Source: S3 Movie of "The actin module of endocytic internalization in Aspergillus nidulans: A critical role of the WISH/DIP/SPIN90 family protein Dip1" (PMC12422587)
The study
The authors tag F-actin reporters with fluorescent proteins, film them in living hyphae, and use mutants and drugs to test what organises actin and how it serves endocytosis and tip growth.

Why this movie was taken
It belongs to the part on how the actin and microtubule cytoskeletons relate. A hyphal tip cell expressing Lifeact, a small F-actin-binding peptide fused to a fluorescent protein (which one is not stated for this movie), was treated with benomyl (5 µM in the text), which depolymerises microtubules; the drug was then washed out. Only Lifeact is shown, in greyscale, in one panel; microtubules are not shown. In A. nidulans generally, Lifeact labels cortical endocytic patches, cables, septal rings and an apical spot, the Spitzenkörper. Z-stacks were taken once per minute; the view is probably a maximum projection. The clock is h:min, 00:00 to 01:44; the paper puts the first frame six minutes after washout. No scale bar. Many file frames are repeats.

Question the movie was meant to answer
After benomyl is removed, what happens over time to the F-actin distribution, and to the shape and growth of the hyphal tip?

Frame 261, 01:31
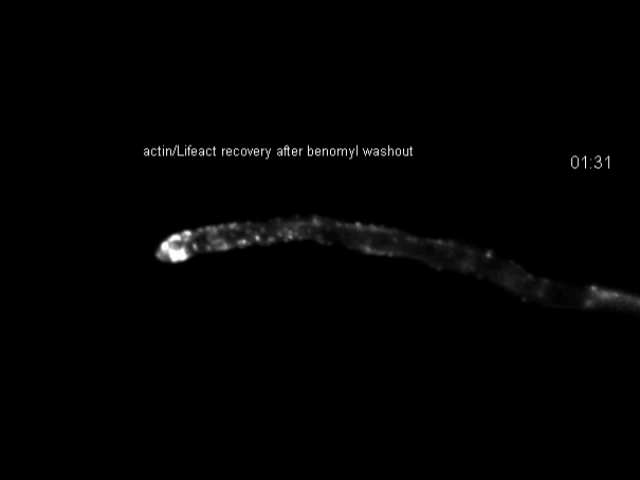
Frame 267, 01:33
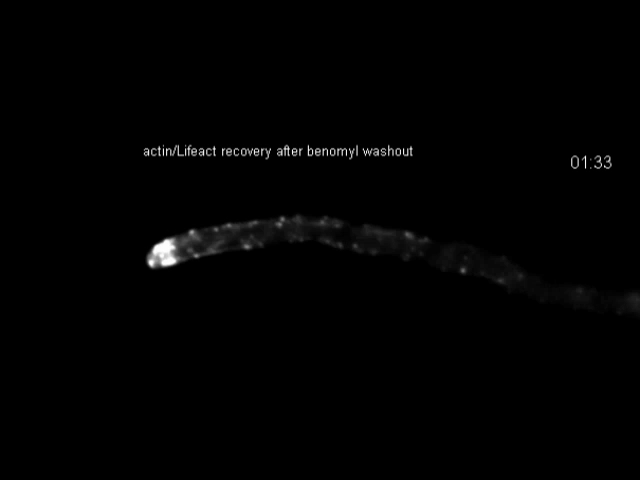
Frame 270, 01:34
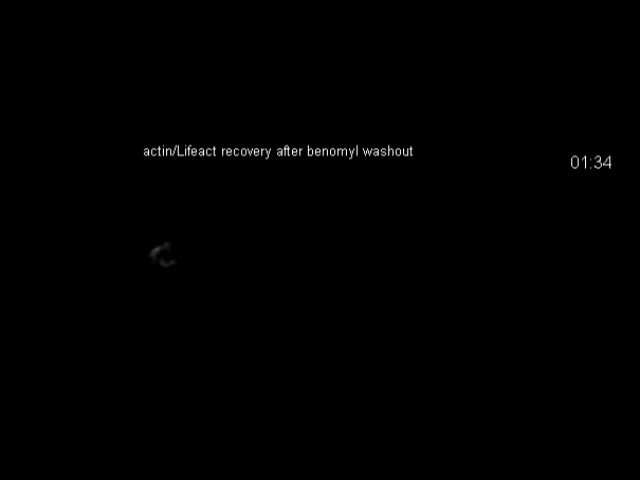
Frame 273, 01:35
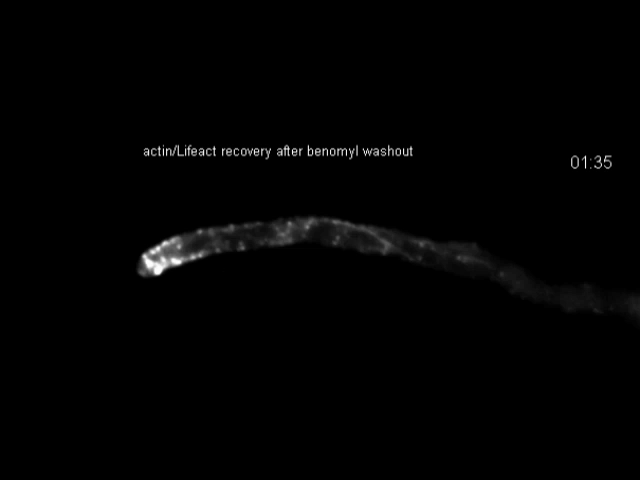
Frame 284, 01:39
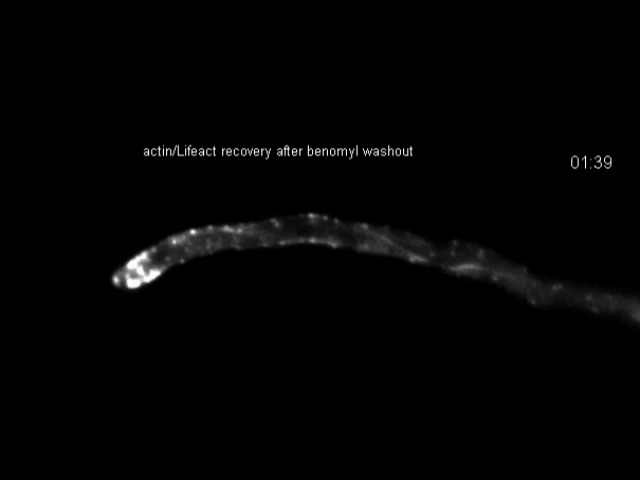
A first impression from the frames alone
The apical F-actin spot, probably the Spitzenkörper, comes and goes in a roughly regular way late in recovery. From the frames and notes, a distinct spot is present at 01:30, 01:32-01:33, 01:36, 01:39-01:40 and 01:43. It is absent or only faint at 01:31, 01:35, 01:37-01:38, 01:41-01:42 and 01:44 (01:34 is unreadable). That is a return about every three to four minutes while the apex advances throughout. Other work in A. nidulans reports pulsed actin assembly and exocytosis at tips on a faster, sub-minute scale. One inference is that this is a slow cycle of Spitzenkörper actin. Another is that a faster pulse has been aliased by sampling once per minute. Five recurrences are few, so focus changes or chance remain real alternatives.

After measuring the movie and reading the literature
Uneven actin spot at a recovering fungal tip
In one fungal tip recovering from a microtubule drug, the actin spot at the very front is bright in some one-minute images and faint in others, but no regular cycle could be shown, and spots in untreated tips also vary.

What is missing comes first. This is one hypha, the only washout movie, with no fast imaging of a washed-out tip and no raw z-stacks, so the cause of the changing spot cannot be tested here.

The Spitzenkörper is a cluster of secretory vesicles and actin at the front of a growing hypha. The first reader proposed that its actin spot returns every three to four minutes late in recovery from benomyl. The uneven spot is visible: strong at 1:30, 1:32-1:33, 1:36, 1:39-1:40 and 1:43, weak or missing at 1:31, 1:37-1:38, 1:41 and 1:44. It is graded, 1:42 has a moderate spot, and variation runs from about 1:04, with strong spots in all of 1:14-1:17 and mostly weak ones at 1:22-1:29.

The rhythm is not supported. Five onsets in the quoted window are matched or bettered in regularity by 8-16% of shuffles, and the strongest spectral peak is unremarkable (p = 0.47; 0.74 over 1:04-1:44). One result favours it: a lag-3 autocorrelation of 0.39 (p = 0.05, one of eight lags), which vanishes over 1:00-1:44. A planted cycle with half the variance is found in 99% of 45-image series but 30% of 15-image series, so the longer record speaks against a steady cycle while a brief one is not excluded. Brightness is rescaled between images, the collar saturates and some images are blurred.

Spots also vary without benomyl. In one untreated tip at 5 fps (S5) the apical signal loses most of its correlation in five seconds and all by ten. In one tip sampled every two minutes (S2) spot strength has CV 0.33 with no short-lag correlation. Fast, undersampled variation is therefore the likeliest reading. Three results count against it as the whole story: S5 dips are mostly brief and shallower than the losses here, neighbouring minutes in this movie are weakly alike (0.28, p = 0.02), and S5 is probably one plane, so part of its flicker may be focus.

The source paper says that a new Spitzenkörper forms after washout but does not describe its variation; S2C Fig stops its stills at 73 minutes. The untreated kymograph in Fig 4G shows a front line without long gaps, judged by eye. The nearest opened work, PMC4860496, reports seconds-scale turnover of tip actin cables; only uneven spot strength in this one tip is added.

Verdict: real, irregular variation in 1 of 1 washed-out tips; the slow cycle is unsupported, and a washout-specific instability remains open but unlikely.

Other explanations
1. Focus, z-coverage and display scaling as the main cause of the absences: about 0.3 (overlaps the best explanation). For: edge and flank softness correlations, blurred 1:27, 1:29, 1:38. Against: 1:31 and 1:41 have a sharp collar and a weak spot; subapical sharpness index does not track the spot.
2. A true 3-4 min cycle: about 0.05. For: lag-3 autocorrelation 0.39. Against: period-free tests, the longer record, and the source's untreated kymograph (Fig 4G, 10-s interval), which by eye shows a front line without long gaps over 420 s.
3. A fast regular pulse aliased by one-minute sampling: about 0.1. S5 changes fast but shows no clear periodic peak in 2 min.
4. Slow, irregular instability of the re-formed Spitzenkörper after washout: about 0.15. For: lag-1 correlation 0.28 and the weak stretch 1:22-1:29. Against: S2 without benomyl varies too.
5. Some single-frame spots are endocytic patches, since only Lifeact is shown: possible, untested.

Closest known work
PMC4860496 (opened, passages only), nearest: A. nidulans actin cables at the tip grow and shrink at about 0.6 µm/s, their apical ends sometimes move along the membrane, and the discussion suggests calcium-linked cycles. Same: seconds-scale turnover of apical actin. Differs: cables rather than the spot's brightness, no washout. What is left as new: only a description of uneven spot strength in one washed-out tip.
PMC3281053 (opened, passages only): in benomyl MyoE-GFP stays at the Spitzenkörper but the tip growth apparatus is less stably held at the tip. Same: instability linked to microtubules. Differs: myosin, displacement, drug still present.
PMC12422587 (source, opened in parts): a new Spitzenkörper appears; its variation is not described.
PMC12704382 (not opened, abstract only): spheroid versus crescent vesicle clusters in Botrytis.
The pulsed actin/exocytosis work recalled by the first reader was not returned by searches, so it was not checked.

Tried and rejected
The threshold profile merged spot and collar in saturated frames and was replaced by a background-subtracted apical blob, which found no local maximum (scored 0) at 1:00, 1:08, 1:27 and 1:29; blur or edge placement may hide weak spots there. Spot against growth speed was rejected as an edge effect. The first S2 montage caught the caption, corrected; late S2 frames where the tip leaves the search area were excluded. Two S5 scripts failed, repaired in a check. S1 and S28 show tips too small for this measure. The earlier view that the finding is "already known" was withdrawn: no opened paper measures the spot's brightness over time.

